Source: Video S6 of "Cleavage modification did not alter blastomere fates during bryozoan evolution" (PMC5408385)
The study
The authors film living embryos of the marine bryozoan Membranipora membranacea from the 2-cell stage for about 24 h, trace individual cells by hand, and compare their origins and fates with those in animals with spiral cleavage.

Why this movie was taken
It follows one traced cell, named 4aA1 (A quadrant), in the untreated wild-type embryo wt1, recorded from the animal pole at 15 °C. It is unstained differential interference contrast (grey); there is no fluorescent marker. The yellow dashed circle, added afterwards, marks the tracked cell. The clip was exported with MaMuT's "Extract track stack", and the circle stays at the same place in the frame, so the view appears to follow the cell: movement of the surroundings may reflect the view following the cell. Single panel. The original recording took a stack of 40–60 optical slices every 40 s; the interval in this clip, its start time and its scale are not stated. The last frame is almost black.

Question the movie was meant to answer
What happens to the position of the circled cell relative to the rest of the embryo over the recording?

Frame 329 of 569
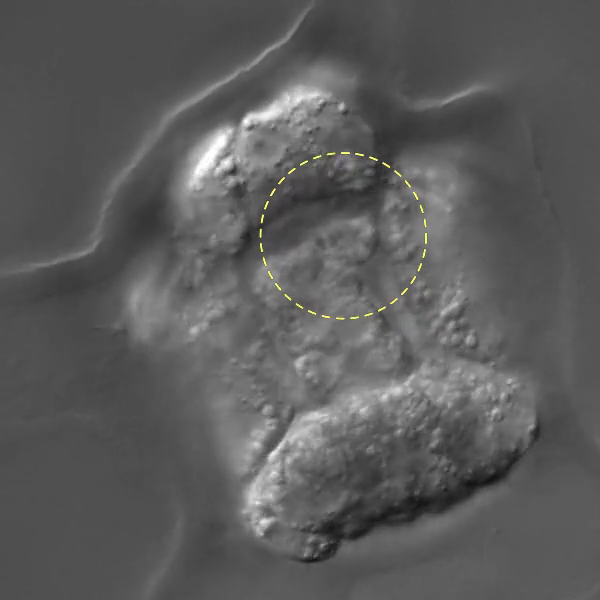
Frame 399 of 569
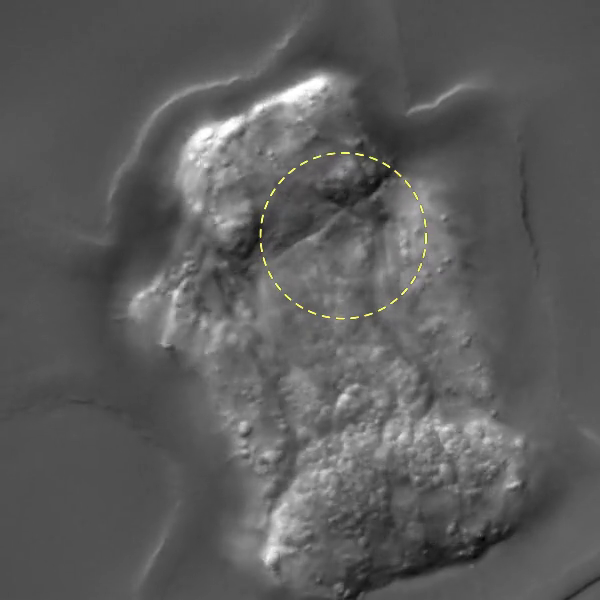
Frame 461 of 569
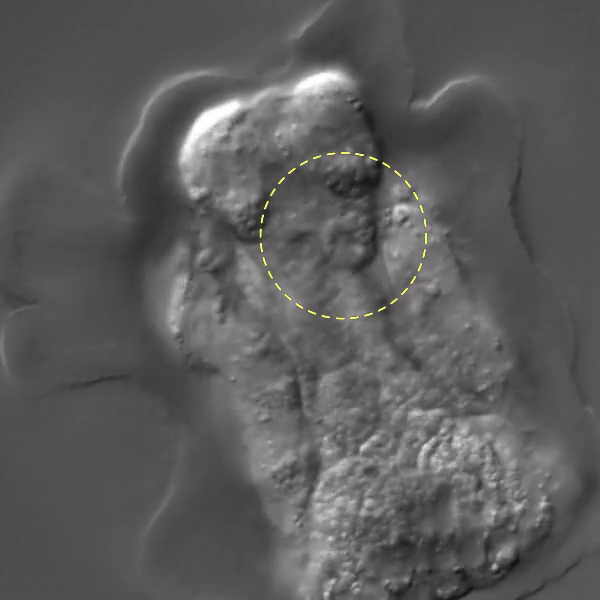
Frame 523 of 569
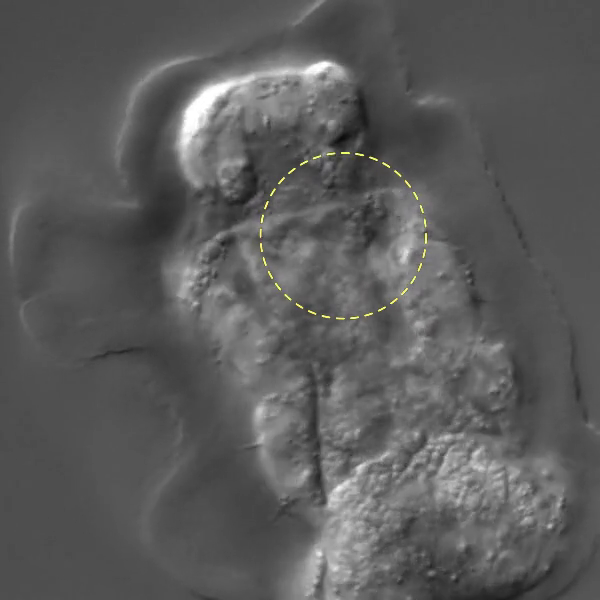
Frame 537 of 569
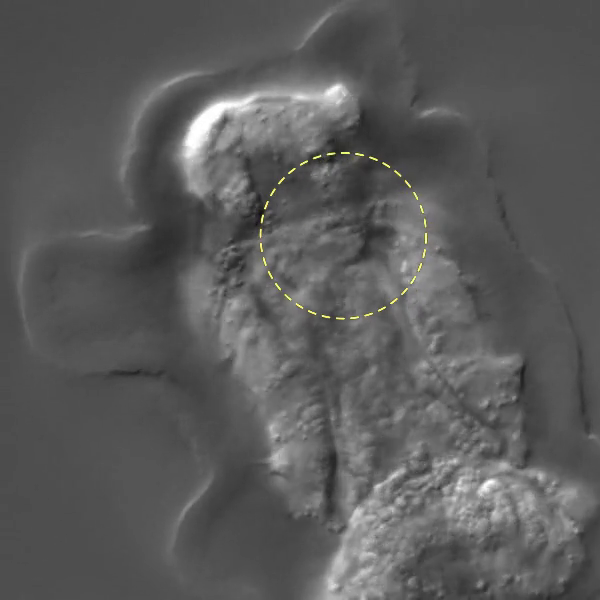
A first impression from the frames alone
4aA1 stops and seems anchored to the slab just as the embryo begins its main lengthening. From about frame 337 the cell keeps a nearly constant distance from the slab, while the tissue on its sheet side stretches strongly (frames 360 to 559). Uniform stretch would have carried it away from the slab in proportion. The cell may have reached a target and adhered, or the slab end may simply not stretch (both inference). The close timing of arrival and elongation is worth testing.

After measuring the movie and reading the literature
Migrating bryozoan cell stops, but anchoring not shown
In one filmed bryozoan embryo a muscle-forming cell stops approaching the future apical organ at about the time the embryo lengthens faster, but one close neighbour from another lineage keeps about the same place, so the film cannot show that this cell is specially anchored.

What cannot be tested comes first: the films carry no depth coordinates, no adhesion marker, no ablation and no second embryo with this cell tracked. Whether 4aA1 is anchored is therefore open.

4aA1 is a left-side mesodermal cell. The 'slab' is the apical disc, forerunner of the apical organ; the 'sheet' is the corona side. Because the movie follows the cell, I measured it in Video S4, which shows the same embryo in a fixed field (clocks linked by a brightness step; weaker late).

The arrest is seen, in one cell of one embryo. Its distance to a disc cell falls from 188 to 74 px by S6 frame ~337 and then stops falling; the fitted break is ~362. Disc-to-corona length begins to rise at ~330. The whole outline, however, was already lengthening before arrival, so arrival matches an acceleration, not the onset.

The distance is not strictly constant. It grew 7% by frame ~427 (total length 23%), 13% by ~467 (26%) and 26-29% by ~490 (27-28%). The cell thus lags behind the stretch for about 130 frames, as the reader saw, then catches up. In the tracked movie, the boundary below the disc moves from ~16 to ~30 px from the circle centre while the corona edge recedes from 155 to ~240-254 px.

Is the lag special to 4aA1? Up to ~427, no: 4 of 7 B-quadrant tracks gained a similar 2-12%, and the order survives a change of disc landmark (computed). Later the evidence is mixed. At ~467, 8 of 9 other non-disc tracks had grown more than 4aA1. Of the two B tracks at its own level, one keeps its place as 4aA1 does and one (B35) does not. An A-quadrant surface track close to the disc stretched as much as the embryo did. The reader's refuting condition, that all inner cells at that level hold their distance, is met only in part.

My best reading, at about 60%, is that the cell finishes its climb and then moves with surrounding tissue that at first stretches less near the disc. Specific attachment as the cause of the plateau is about 20%. Both are inference, and tilt of the embryo may contribute.

The paper already reports that 4aA1 migrates to the apical organ during elongation and that 4aA forms muscle from corona to apical organ. Muscles reaching an apical plate, and fibres that stop on anchoring, are known in phoronids and zebrafish. What remains is a one-embryo description of the arrest and one lead: a C-quadrant cell that shifts towards the disc later.

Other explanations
1) 4aA1 attaches to the disc as part of the larval muscle. For: paper's fate for 4aA (muscle from corona to apical organ; Fig 7) and the lag behind 8 of 9 tracks at S6 ~467. Against: the adjacent B track does nearly the same, and 4aA1's distance to the disc cell does increase later (74->105 px). Attachment by film end ~40% (from anatomy, unseen); attachment as cause of the plateau ~20%.
2) Tilt/projection alone: the embryo turns from animal-pole to side view. Against as sole cause: 4aA1 drops from 0.76 to 0.32 of L while most B tracks shift far less, though B35 and the adjacent B track also fall, 0.62->0.39 and 0.57->0.37; aspect ratio rises to ~1.9-2.1 in 4 of 4 embryos. Sole cause ~15%; some contribution likely, untested.
3) Arrival triggers elongation: outline lengthening starts before arrival (1 of 1 embryo). <5%.
4) Export artefact: fixed-field Video S4 shows the same arrest. <5%.

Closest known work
Nearest: PMC5408385 (source, opened, passages read): same cell, same migration to the apical organ during elongation, muscle fate. Left as new: only the arrest kinetics and the comparison with neighbouring tracks, in one embryo.
PMC3658900 (opened, passages): phoronid larval muscles from immigrated mesoderm extend to the apical plate, depressors growing to its basal lamina; same anatomy, no single-cell live track or elongation timing.
PMC2543113 (opened, passages): zebrafish muscle fibres anchor at the myotome boundary and stop elongating (laminin-dependent 'boundary capture'); same idea, with adhesion tests missing here.
PMC5764573 and PMC8111721 appeared in search, not opened. Gruhl's Membranipora mesoderm paper was not found in the open collection.

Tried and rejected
Raw S6 kymographs: confounded by circle and focus. Edge tracker in a check locked onto the dashed circle; only its tip trace is used. In a check the slab-lower trace is unreliable before ~370. Checks returned nothing and were replaced by 16, 18 and 27. No splices or repeats apart from fades and one brightness step. My first version said B cells near the disc hold station 'just as well'; the later windows of a check do not bear that out for 3 of the 4, so it is withdrawn. Not run: 3D strain (no z data in the movies) and error bars on single-cell growth (no calls budgeted).

